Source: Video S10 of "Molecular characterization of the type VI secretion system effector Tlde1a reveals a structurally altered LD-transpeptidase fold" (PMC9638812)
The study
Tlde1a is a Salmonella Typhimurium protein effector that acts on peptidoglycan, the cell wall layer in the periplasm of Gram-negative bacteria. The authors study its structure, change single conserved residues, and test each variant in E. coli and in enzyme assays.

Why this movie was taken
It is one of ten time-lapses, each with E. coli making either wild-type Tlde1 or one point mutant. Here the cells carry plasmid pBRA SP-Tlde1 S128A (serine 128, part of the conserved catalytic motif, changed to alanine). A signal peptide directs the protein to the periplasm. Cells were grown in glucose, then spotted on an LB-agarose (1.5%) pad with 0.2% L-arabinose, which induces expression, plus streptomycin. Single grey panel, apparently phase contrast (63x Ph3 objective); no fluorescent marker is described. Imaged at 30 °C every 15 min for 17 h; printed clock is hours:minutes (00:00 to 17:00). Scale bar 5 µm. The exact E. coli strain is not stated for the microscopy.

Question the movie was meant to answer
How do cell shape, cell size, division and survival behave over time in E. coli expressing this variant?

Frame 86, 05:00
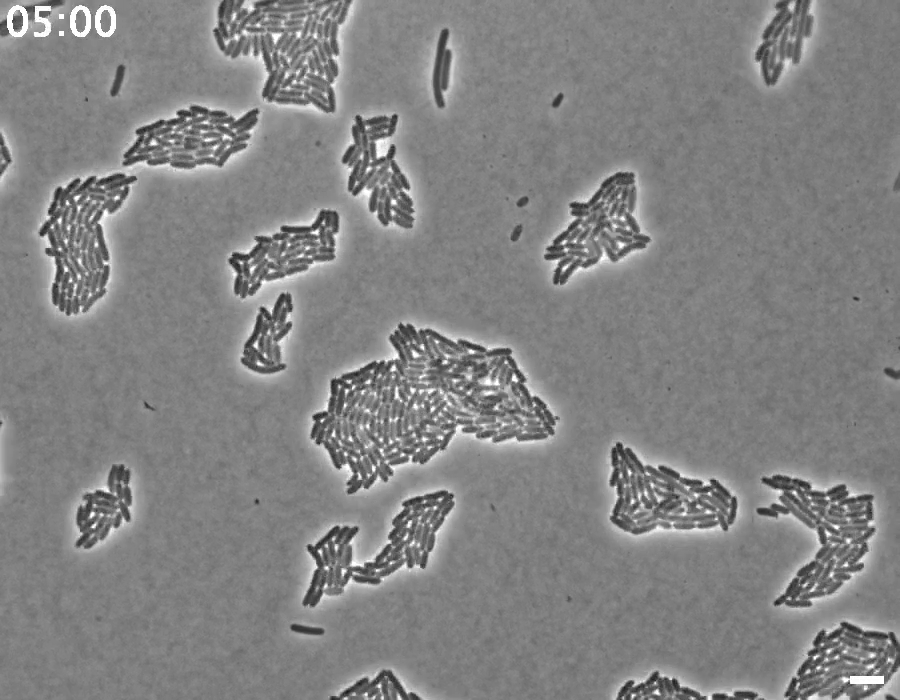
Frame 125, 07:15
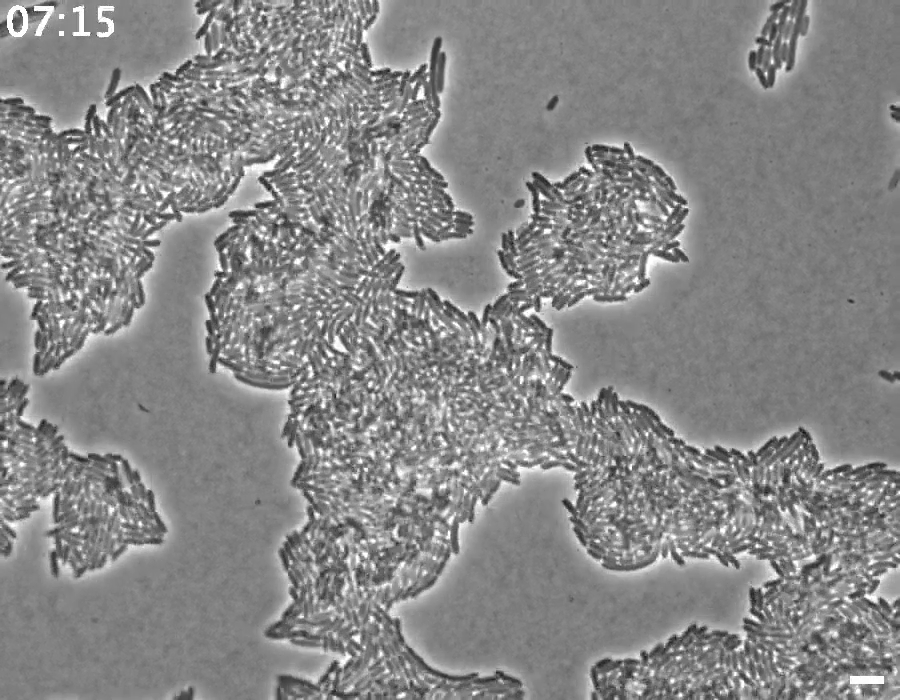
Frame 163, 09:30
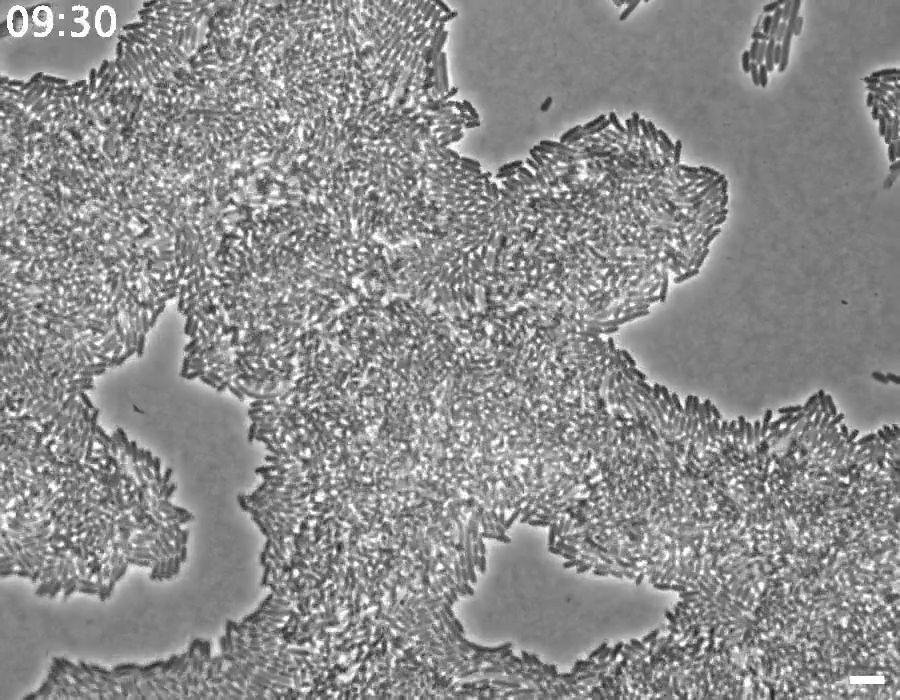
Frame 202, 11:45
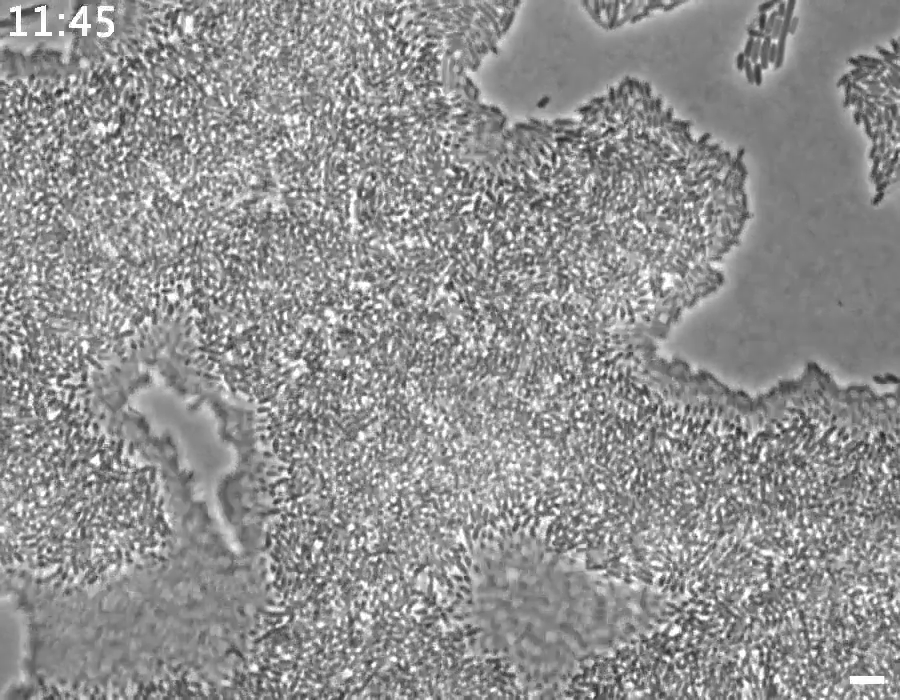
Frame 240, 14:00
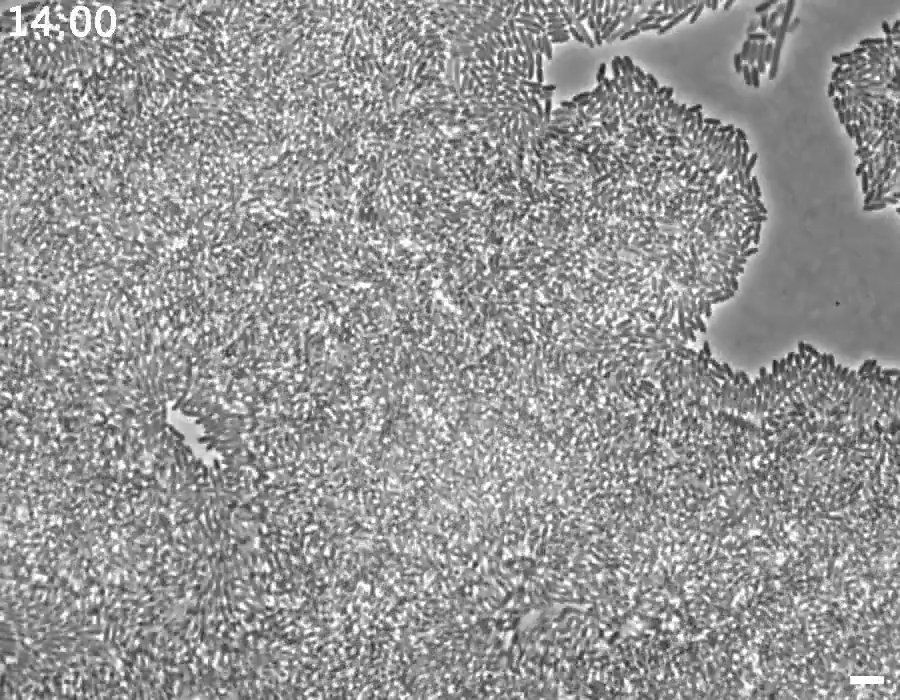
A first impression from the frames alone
A whole clone divides several times, then arrests near the time wild-type Tlde1 would act, and loses cells one by one. Seen: one founder or pair makes about a dozen cells. The raft stops expanding soon after 05:00, although open space surrounds it and nearby colonies still grow. Its cells then turn grey or ghost-like singly until 17:00. Because the whole family stops at about the same time, the cause is probably inherited (inference). Two explanations compete. (a) This lineage is a high arabinose expressor and S128A keeps some activity; the arrest begins near 05:00, when spread stalls in the companion wild-type movie. (b) The founder lost the plasmid and divided until its inherited streptomycin-resistance protein was diluted out; this assumes the plasmid carries the resistance, as the selection suggests. Under (b) the arrest says nothing about S128A. Local crowding is unlikely.

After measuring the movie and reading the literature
One slowly fading colony among thriving bacterial neighbours
One bacterial family in a field of healthy ones slows over a few hours and then stops, with some of its cells fading; smaller families stop in a similar way when the toxin is made inactive by other mutations, so the arrest is no evidence that this mutant is toxic, though its cause could not be tested.

The cause of this arrest could not be tested: the movies have no plasmid marker, viability dye or empty-vector control. What can be tested is whether the arrest is real, how it unfolds, and whether similar arrests occur without a working toxin.

It is real, in one family among roughly 30 founders. At upper right one cell makes about 16-20 visible cells, which stop while open agar surrounds them and neighbours spread. In-frame area rises from 349 px at 00:45 to 2,435 at 04:45, then levels near 2,850. Hourly growth falls from 0.84 doublings through 0.75, 0.55 and 0.66 to 0.19 and 0.04, while siblings reach about one per hour. The raft leaves the top edge from about 03:00, so later values are minima. It slows over hours rather than stopping at once: pale cells on the right stop first, dark cells on the left divide longer. Some cells later become ghosts, but several stay dark to 17:00 and one still lengthens.

Arrest without catalytic activity is visible. In C131A, which lacks the catalytic cysteine, four of eight hand-picked founders or small clones grew and then stopped; two never grew, one lagged before growing, and one grew normally. H129A and R115A contain non-growing rods and slow clones too. However, none of the three loss-of-function movies shows an arrested family as large as this one, so the late arrest after about four divisions is a single case.

Evidence against wild-type-like poisoning is only moderate. The raft does not balloon, but a quarter to a half of same-sized wild-type windows do not exceed its largest width either, and at 09:30 that width is slightly above the usual range for non-toxic cells. One other S128A pair contains an 11-um cell, although C131A has long cells too.

I favour a founder that lost plasmid and outgrew inherited protection from the streptomycin in the pad (about 45%), with other founder damage or burden close behind (30%) and residual S128A activity less likely (15%). Simple dilution predicts straight-line growth, but the target's fit depends on threshold, and one R115A clone slowed and recovered.

The paper reports normal division for S128A and, in the passages read, does not mention arrested clones. The nearest result, PMC9090333, followed E. coli after loss of a chloramphenicol-resistance gene: growth declined over 5-7 generations, most cells stopped and some recovered. What remains is one unexplained example of a probably known kind, useful mainly as a caution against reading isolated arrested clones as effector toxicity.

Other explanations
(b) Other founder-level failure not needing Tlde1 activity (overexpression load, envelope stress, damaged or aged inoculum): about 30%. For: non-growing rods in every movie checked (S128A 5 interior, H129A about 6, R115A about 7; gallery) and the recovering R115A clone. Not separable from the favoured account here. (c) Residual S128A activity in a high-expressing lineage: about 15%. For: the stop overlaps in time with the WT stall; an S128A pair cell reached about 77 px (about 11 um) without visible division, near the WT mean length in Fig 5B; the target's largest width (15.2 px at frame 163) exceeds the 95th percentile of same-sized S128A and C131A windows (13.4, 12.6). Against: arrest and long cells also occur in C131A; no WT-like bulging in the target. That last point is weak: 51%, 26% and 34% of same-sized WT windows at frames 112, 133 and 163 also stay at or below 15.2 px. (d) Local pad or contact effect: about 5%; neighbours grow and agar around is open. (e) Edge, focus or repeated-frame artefact as whole cause: under 2%. Remainder unknown.

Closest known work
Nearest: PMC9090333 (opened): E. coli losing a chromosomal cat gene under chloramphenicol decline over 5-7 generations as the enzyme dilutes; 62.7% stop and 37.3% recover. Same: gradual, delayed, inherited decline and occasional recovery. Differs: there the deletion and protein were measured; here loss is presumed, the drug is streptomycin, and no marker exists. Left as new: only an uncaused example in S128A cells. PMC10899753 (opened): single-cell plasmid loss with toxin-antitoxin killing; different cause. PMC7307788 (opened): theory of dilution delay, for sensitive-to-resistant change. PMC10960800 (abstract only): plasmid copy-number noise and transient resistance.

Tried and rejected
Synchronous arrest at 05:00: rejected. Linear growth as a dilution signature: fits better than exponential in the S128A pair, one H129A and one R115A clone (0.995 v 0.959, 0.996 v 0.975, 0.988 v 0.933) but not in a second, short H129A track (0.988 v 0.995), and is threshold-dependent in the target; not used as proof. Whole-frame maximum widths compared unequal samples; replaced by same-sized windows, which weakened the no-swelling argument. In a check the target's median width (7.2-10 px) exceeded whole-field S128A (5.7-7.2); packed cells merge, so not interpreted. Automatic arrested-founder counts include debris and empty agar, confirmed by gallery; only visible rods counted. C131A seeds were hand-picked, so 4 of 8 is not a frequency.

